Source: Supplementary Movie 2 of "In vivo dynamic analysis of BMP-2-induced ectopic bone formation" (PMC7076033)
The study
The authors implant a collagen sponge carrying 2.5 µg BMP-2 under the back skin of mice, which induces bone outside the skeleton, and image the site in living, anaesthetised animals by two-photon microscopy through the flipped skin.

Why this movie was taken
It is part of the basic description of the imaging method, without drug treatment. Col2.3-ECFP mice: cyan, osteoblasts expressing ECFP from a type I collagen promoter; red, blood vessels (intravenous rhodamine); blue, second harmonic signal from collagen fibres/bone (the implanted sponge is also collagen). Four panels: day 7 (top left), day 10 (top right), day 14 (bottom left), day 21 (bottom right) after implantation. Views are of the outer part of the sponge. Each panel is a time-lapse of maximum projections; the printed clock runs from 0:00:00 to 1:00:00 (1 h). Scale bars 100 µm.

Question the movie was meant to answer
What do osteoblasts, collagen and blood vessels look like at the implant on each day, and do the cells move or change within the hour?

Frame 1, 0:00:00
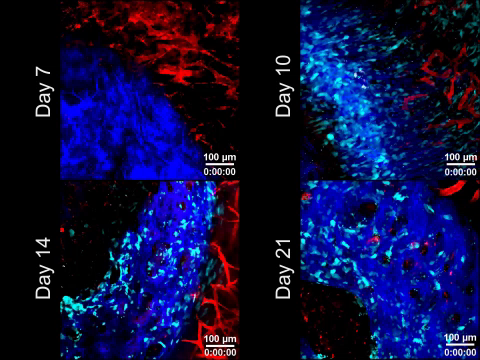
BMP-2 released from the implanted sponge is turning soft tissue under the skin into bone. From other work, BMP-2 drives local mesenchymal progenitors through Smad signalling and Runx2 into osteoblasts, which secrete type I collagen and mineralise it, while vessels supply oxygen and further cells. Col2.3-ECFP marks a late step: in marrow-cell cultures from these mice, ECFP rises with osteocalcin rather than with type I collagen or alkaline phosphatase (PMC5775424), so it reports mature osteoblasts. Second harmonic signal reports ordered collagen without separating sponge from new matrix, and rhodamine marks perfused vessels.

At day 7 the tissue has vessels outside the sponge but no visible ECFP cells, so the fibrous collagen is probably mostly implant; responding progenitors, or even early osteoblasts, could be present unlabelled. By day 10 osteoblasts are abundant: spindle-shaped cells lie roughly parallel and grade into a crowded band where collagen signal is stronger, with vessels on the outer side. At day 14 osteoblasts line and populate a compact collagen shell around an inner space. At day 21 the shell is broader and its cells more scattered; rhodamine in or beside some of its holes suggests vascular canals, and some embedded cells may be becoming osteocytes.

The panels sample stages, not one tracked site. The coming hour tests whether these cells migrate or stay put while building matrix.

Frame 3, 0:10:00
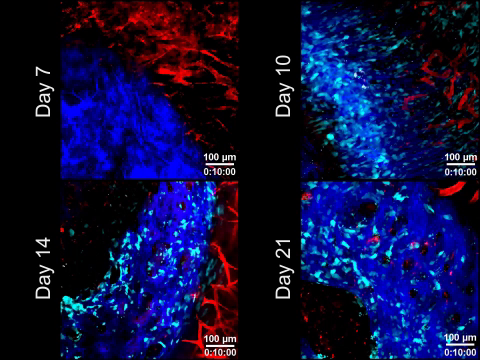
The osteoblasts stay in place over these first ten minutes. At days 10, 14 and 21 the same ECFP cells keep their positions and neighbours, both in the crowded day-10 band and along the day-14 and day-21 bone surfaces. That fits cells anchored by integrins to the matrix they secrete, although the frames do not show adhesion. It rules out rapid migration but not a slow crawl: osteogenic cells in calvarial cultures move at about 5 µm per hour before mineralisation and under 1 µm per hour after it (PMC6759523).

The collagen pattern also holds, as expected, since mature bone surfaces gain only a fraction of a micrometre to about a micrometre per day.

Two tissues change in brightness without moving. At day 21, ECFP in the cells near the inner surface is already about 15% stronger, too fast for new osteoblasts to form, so a small change in the depth imaged is likelier. At day 7 some rhodamine-filled segments outside the sponge become clearer, one outer vessel by about half, with the layout unchanged; slight tissue movement explains this better than sprouting. No ECFP cells have appeared there.

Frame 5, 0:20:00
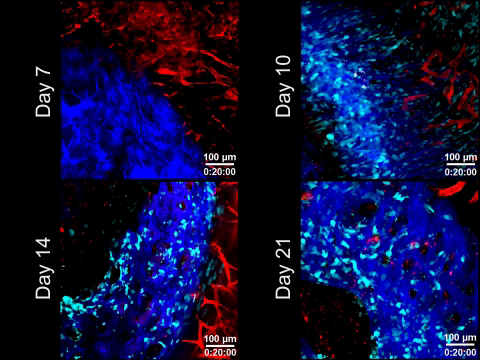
The osteoblasts already visible still hold position at twenty minutes: at days 10, 14 and 21 I can match them to the same neighbours and bone surfaces. This strengthens the reading of a settled population, but says nothing about secretion, because collagen laid down in minutes would be too thin to resolve.

Day 21 is not steady, however. ECFP in the bone beside the inner space rises by about another 30%, faint rhodamine spots emerge inside the bone, and the outer collagen border has retreated by several micrometres since the start. Cells, vessels and matrix changing together fit bone sliding slowly through the imaged depth, not osteoblasts switching on.

The day-7 vessels vary in the same spirit. The brightest segment beside the sponge loses about a fifth of its rhodamine signal while a fork farther out begins to fill in; the branches keep their course and none enters the collagen. Vessel regression should take longer than this, so a depth shift is the likeliest cause, with a local change in perfusion possible. Leakage from immature vessels could explain the haze between them, but the haze is not spreading here.

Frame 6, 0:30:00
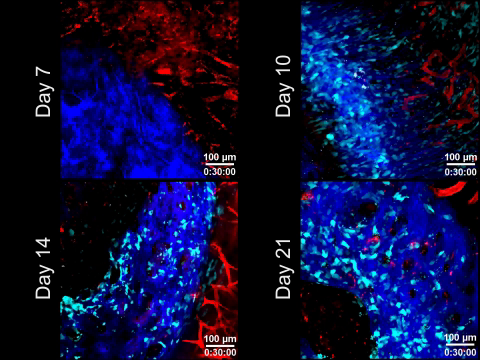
The bone at day 21 reveals more osteoblasts at half an hour. ECFP near the inner space jumps by more than a third in this interval, some of it from cells barely visible before, and a curved rhodamine-filled structure emerges near the inner surface. These cells appear in place, without moving in from the sides. Late osteoblasts in culture can switch on a reporter inside a lacuna (PMC6759523), but many cells doing so within minutes, together with a vessel-like structure appearing and the bone edge retreating, fits deeper or shallower bone entering the stack far better.

The other labelled osteoblasts keep their places at days 10 and 14, though ECFP at day 10 has faded by over a tenth since the start. No ECFP cell has appeared at day 7.

At day 7 the bed beside the sponge keeps fading while the fork farther out brightens. Falling plasma rhodamine alone should dim neighbouring vessels together, so loose tissue shifting in depth, or blood switching between small vessels, fits better. The day-10 vessels are slightly dimmer, and those outside the day-14 bone almost unchanged.

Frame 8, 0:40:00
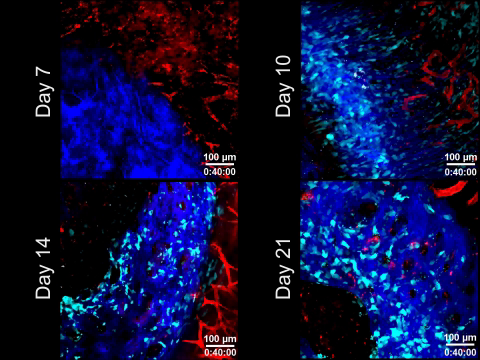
The osteoblasts stay put through a fourth interval: the ECFP cells already visible at days 10, 14 and 21 keep their places, and no ECFP cell has appeared at day 7. At day 21 more ECFP and rhodamine still come into view near the inner space, at a slower pace than in the previous ten minutes, while the outer vessel shows more of its length. Bone is therefore not holding the field still at every stage; only the day-14 vessels and collagen keep nearly the same picture.

The younger vessels continue to change in opposite directions. At day 7 a bright segment beside the sponge and a long one farther out have faded again, while the forked branch has become clearer and more continuous. At day 10 the segment nearest the osteoblasts brightens by about a quarter, with little change in the outer network. Loose tissue shifting in depth, or blood flow switching between small vessels, could do this; the parallel day-21 change in cells and matrix favours depth for that panel. The clearer branch is probably not a sprout, since parts of its course were already visible.

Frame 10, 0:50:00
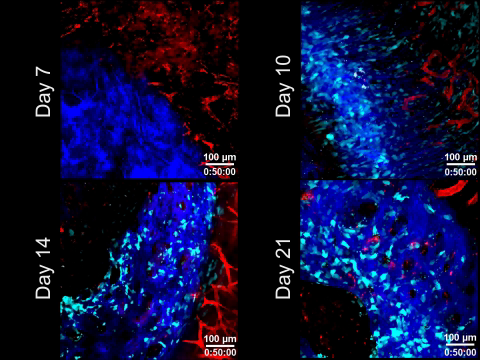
The osteoblasts are still anchored at fifty minutes: at days 10, 14 and 21 the ECFP cells keep the same places and neighbours. Day 21, which had been revealing more ECFP in each earlier interval, pauses: its cells, rhodamine spots and bone edge barely change. The day-10 cells fade a little more while their collagen signal hardly drops, so mild photobleaching may add to any depth change. Day 7 still shows no ECFP cells.

The day-7 vessels follow a progression: the bed beside the sponge dims further, the fork's outer limb becomes thinner and fainter after peaking ten minutes earlier, its bend brightens, and a short segment nearer the sponge fills in. Neighbouring segments entering and leaving view in turn is what tissue sliding through a fixed depth would produce, while sprouting or regression would usually take hours to days. At day 10 the segment nearest the osteoblasts, which had brightened, dims again, which could instead be intermittent filling. Without tracking blood cells, the frames cannot separate these.

The vessels beside the day-14 bone hold nearly steady.

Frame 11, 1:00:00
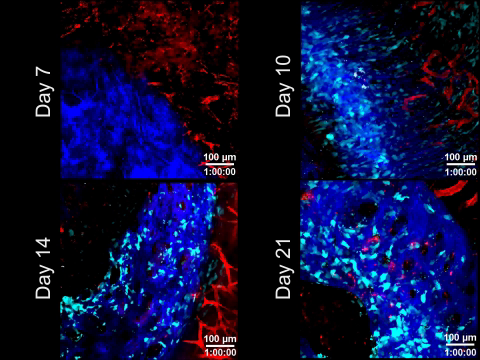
The osteoblasts finish the hour without visible migration: cells matched from the start at days 10, 14 and 21 have typically shifted by less than a micrometre, near the limit of what can be measured here, and day 7 still has none. That suits osteogenic cells held in mineralising matrix, which in culture average 0.7 µm per hour (PMC6759523).

At day 21 the change resumes after its pause. One embedded cell more than doubles in ECFP brightness, cells near the inner space brighten, and new rhodamine spots appear beside them. The outer collagen border retreats by several more micrometres, and more of the outer vessel shows beside the bone. Resorption or growth of that size would not happen in ten minutes, so joint changes in cells, matrix and vessel point to a small further depth shift.

At day 7 the fork's outer limb keeps fading while its bend stays bright, and the day-10 segment nearest the osteoblasts has brightened again. These still fit tissue movement or intermittent perfusion. Overall, differences between stages probably accumulate over days through recruitment, differentiation and matrix deposition, none of which is visible within this hour.

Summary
BMP-2 from the sponge directs local cells to form bone. From other work, progenitors become osteoblasts that secrete and mineralise type I collagen near a blood supply. At 0:00:00, day 7 has perfused vessels outside the collagen and no visible ECFP cells. Day 10 has crowded, spindle-shaped osteoblasts, day 14 a cell-rich collagen shell, and day 21 broader bone with holes, some associated with rhodamine. The panels sample stages; they do not follow one implant.

From 0:00:00 to 1:00:00, osteoblasts keep their layout without obvious migration. Day-7 vessels are briefly clearer at 0:10:00, then grow sparser overall, while a fork fills in, its outer limb peaking at 0:40:00 and fading afterwards; day-10 vessels change less. Tissue shift or altered filling is likelier than remodelling. Day-21 ECFP near the inner space rises from 0:10:00, fastest between 0:20:00 and 0:30:00, pauses at 0:50:00 and ends at well over twice its starting level, with some cells newly visible. Rhodamine spots emerge inside the same bone and its outer edge retreats by roughly 10–20 µm, so slow depth drift is probable.

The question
The movie answers partly. The 0:00:00 frame clearly shows vessels beside collagen without visible osteoblasts at day 7, abundant aligned osteoblasts with outer vessels at day 10, a populated shell at day 14, and broad, perforated bone at day 21. Because this reporter follows osteocalcin (PMC5775424), day 7 could still contain unlabelled early osteoblasts. Comparing 0:00:00, 0:30:00 and 1:00:00 shows that cells visible throughout typically shift by less than a micrometre, and collagen gains no territory. Individual movements of a few micrometres, slow secretion and unlabelled cells remain untested. Vessel and ECFP brightness changes are real in the images, but maximum projections cannot establish a biological cause. Sponge collagen and new matrix cannot be separated.

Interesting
First, day-10 osteoblasts outside the dense band point across it, nearly at right angles and toward the vessel side. They may follow collagen fibres, tension or an earlier migration path. Alignment is clear, its cause uncertain. Fibre-orientation analysis, day 8–10 tracking and contractility inhibition would test this.

Second, dim, elongated ECFP cells lie between the day-14 bone and its outer vessels, and fade by over a quarter in the hour, faster than the cells in the shell. They could form a periosteum-like layer supplying osteoblasts, or simply lie deeper. I am moderately sure of the layer, unsure of its identity. Periostin staining and lineage tracing would help.

Third, day-21 ECFP brightens in a regional cluster while day-10 ECFP fades by about a fifth and day-14 ECFP by about a seventh. Depth drift is likeliest at day 21, since bone edge, rhodamine and ECFP change together; reporter switching on in place is possible but less likely. At day 10 collagen signal barely falls, so some ECFP loss may be bleaching. Drift-corrected stacks, with collagen signal as a depth reference, and a constitutive second reporter would distinguish these.

